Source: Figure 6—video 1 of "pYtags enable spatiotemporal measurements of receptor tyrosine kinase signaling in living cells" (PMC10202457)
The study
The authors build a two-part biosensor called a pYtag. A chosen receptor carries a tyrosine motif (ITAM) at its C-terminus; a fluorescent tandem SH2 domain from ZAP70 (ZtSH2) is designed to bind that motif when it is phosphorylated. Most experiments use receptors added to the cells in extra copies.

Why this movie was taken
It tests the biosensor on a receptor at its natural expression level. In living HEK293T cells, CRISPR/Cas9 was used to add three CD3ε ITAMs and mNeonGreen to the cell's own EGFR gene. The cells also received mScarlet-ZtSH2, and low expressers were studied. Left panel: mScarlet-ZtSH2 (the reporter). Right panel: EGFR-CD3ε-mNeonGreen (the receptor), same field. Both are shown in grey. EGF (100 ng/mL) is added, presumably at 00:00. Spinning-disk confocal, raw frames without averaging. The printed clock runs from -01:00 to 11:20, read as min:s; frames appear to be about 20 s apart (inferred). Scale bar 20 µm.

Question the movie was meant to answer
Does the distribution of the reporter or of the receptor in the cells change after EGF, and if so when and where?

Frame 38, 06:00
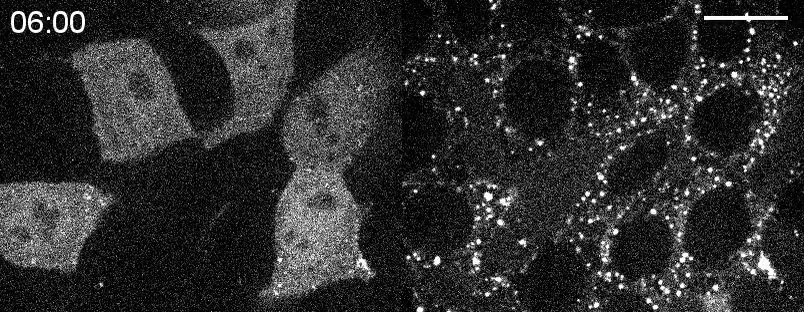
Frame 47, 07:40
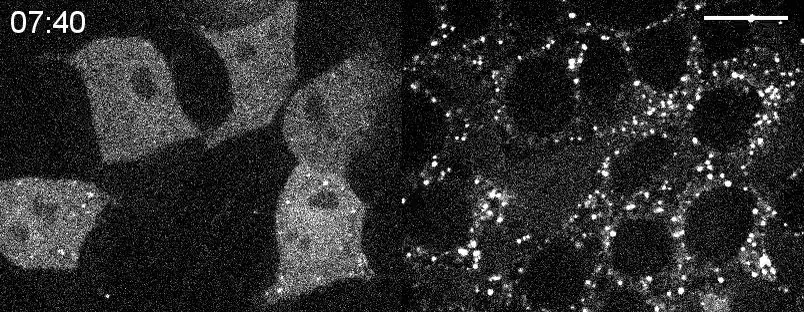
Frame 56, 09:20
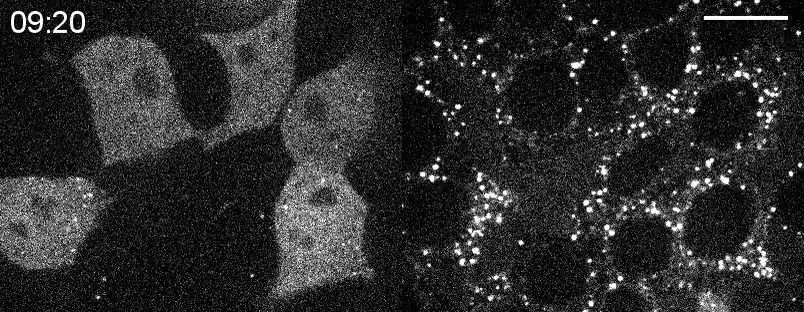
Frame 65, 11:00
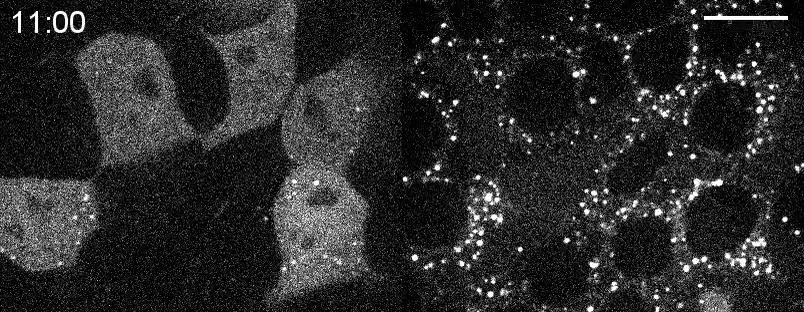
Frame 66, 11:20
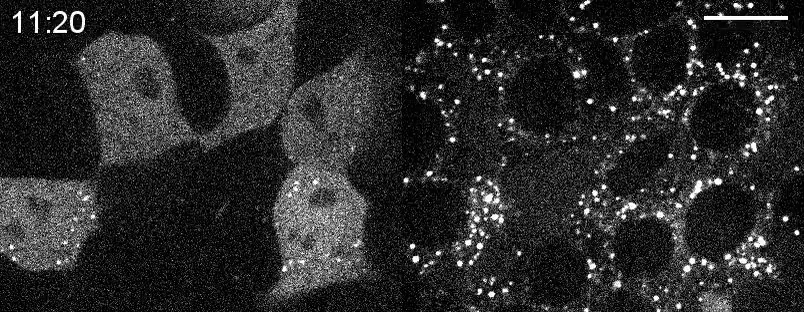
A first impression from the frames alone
Reporter returns on endosomes as a second phase after the surface signal has faded. Seen: ZtSH2 marks the plasma membrane from 00:20, is sparse as discrete spots around 05:00-06:20, then becomes clear on EGFR vesicles at 07:00-07:40 and sharpens again at 10:00-11:20. The notes judged that EGFR vesicle brightness had largely levelled off by 08:00-09:20, so growing receptor load explains the first rise more easily than the late sharpening. Inference: receptors may be rephosphorylated after entry, for example because ligand stays bound and packing on endosomes favours kinase over phosphatase. Alternatives are vesicle clustering that lifts a constant phosphorylation above the free pool, or focus drift. Other work shows EGFR can signal from endosomes; a dip followed by a rise at natural receptor level would separate two signalling pools in time.

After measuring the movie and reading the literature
Sensor shifts to vesicles; second phase not shown
After the growth factor is added, the activity sensor passes from the cell edge to internal vesicles in two of five measured cells and mostly fades in the other three, with no gap at five to six minutes and no proven second burst.

When EGF binds, its receptor is phosphorylated and soon taken into endosomes. The first reader saw the reporter at the surface, then a sparse spell at 5-6 min, then a return on vesicles, and proposed rephosphorylation inside the cell.

The test that decides the mechanism, blocking the kinase at about 6 min, cannot be run on this movie. What follows concerns where the reporter is, not why.

Reporter on vesicles is real: it grows in both cells named, and neither random positions nor EGFR vesicles outside bright reporter cells show it.

The gap is not supported. In these two cells edge reporter falls while vesicle reporter rises, and total excess reporter at 5-6 min stays close to its earlier level. An artificial loss of 25% placed there was plainly recovered by the same measurement. The impression of absence probably comes from many dim vesicles in noisy single frames (inference).

This handover holds in only 2 of 5 measured cells. In the middle-right, upper-left and upper-middle cells the total falls and stays low, so most of the reporter signal there is lost, or sits on vesicles too faint or out of plane. The lower-right cell also has a shallow low of about 20% at 9-10 min, later than claimed.

Receptor load explains much of the first brightening. EGFR per vesicle roughly doubles by 7 min, and among bright vesicles there is no reporter rise from 5 to 8 min. Against this, unsaturated vesicles in the lower-right cell gain reporter at equal EGFR until 10 min, then lose it; numbers are small, and the lower-left and middle-right cells do not repeat it.

The late sharpening is clear in 1 of 5 cells, where reporter per receptor goes from 0.15 to 0.23, weak in two, and absent in two. Clipped EGFR clusters become more common at the same time, and 18 tracked vesicles cannot separate fusion from phosphorylation. Focus is not excluded, though fine contrast was steady.

The other four movies are not a test. The paper itself reports surface decline, receptor loss by 8 min and puncta retaining reporter, shown in Fig 6D, and gefitinib-sensitive endosomal reporter. The nearest result, PMC4384751, found phosphorylated EGFR per endosome rising early and then settling.

I hold, at about 65% and for two cells, that labelled receptor moves inward and gathers in brighter endosomes. A separate second phase is not shown.

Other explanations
(1) Second phase by rephosphorylation on endosomes: about 12%. For: LR ratio 0.218, 0.187, 0.237; LR matched-brightness dR 24 to 47; LL tracks +16±7.5 at unchanged but clipped EGFR; a weak late gain in UL. Against: no trough at the claimed time in 2 of 2 cells, no late gain in MR or UM, no matched-brightness rise from 5 to 8 min in bright vesicles. Decisive test (inhibitor at 6 min) cannot be run here.
(2) Phosphorylation rising on vesicles without any dip (slow net gain per receptor): about 15%. For: interior R/G rises in LL and LR; unsaturated LR spots -4.9 to 30.2. Against: unsaturated LL spots 14.0, 17.4, 13.7, 6.8, 12.2 and MR 2.6-6.9 show no rise; LR returns to 2.8; early interior spots include unstimulated EGFR.
For the LR late step alone:
(3) Fusion or clustering hidden by EGFR clipping, about 55%. For: saturated spots more common, upper cluster merges, LR tracks dG +35. Against: spots with 10-20 saturated pixels still go 31 to 50.
(4) Vesicles entering the plane or focus, about 25%. For: single plane, moving vesicles. Against: EGFR fine contrast steady after 300 s.
Minor: bleed-through, below 3% (R/G 0.01-0.06 outside reporter cells); bleaching (whole LR 111 to 106, LL 100 to 95).

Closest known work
Nearest: PMC4384751 (Villasenor 2015, opened, passages), HeLa EGFR BAC cells, 10 ng/mL EGF, FRET. Phosphorylated EGFR per endosome rises rapidly, then stabilises after about 20 min; EGFR per endosome first rises too. Same: activity marker per endosome rises early along with receptor load. Differs: fixed time points, other cell and dose, direct p-EGFR. What is left as new: only live 20 s sampling with an SH2 reporter on endogenous EGFR, and an unproven late step in one cell.
PMC10202457 (source, opened): states retained ZtSH2 on internalised puncta; does not measure them.
PMC11828472 (opened, passages): endogenous VAV2 goes to the surface, then EGFR endosomes, live in HSC3 cells; an effector, not a receptor tag.
PMC7889693 (opened, passages): APPL1 binds phosphorylated EGFR on endosomes within minutes; no dip and return in the passages read.
PMC4716840 (not opened, search abstract): vesicular recycling past PTP1B suppresses EGFR phosphorylation.

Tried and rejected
My first summary of a flat total pooled LL and LR only; counting all five cells narrowed it to 2 of 5. Uncorrected edge contrast was rejected: about -50 before EGF. Nucleus/cytosol measurement drifted too much per cell. Tracking left 18 vesicles across the late step. Late EGFR cores are clipped (about 20-33%), biasing late R/G up; limiting to unsaturated spots left n of 5-20 in LL and LR and no consistent trend. Injected loss was recovered at 25% and 50%. Not possible here: inhibitor, volume data, unclipped EGFR, a second knock-in movie.

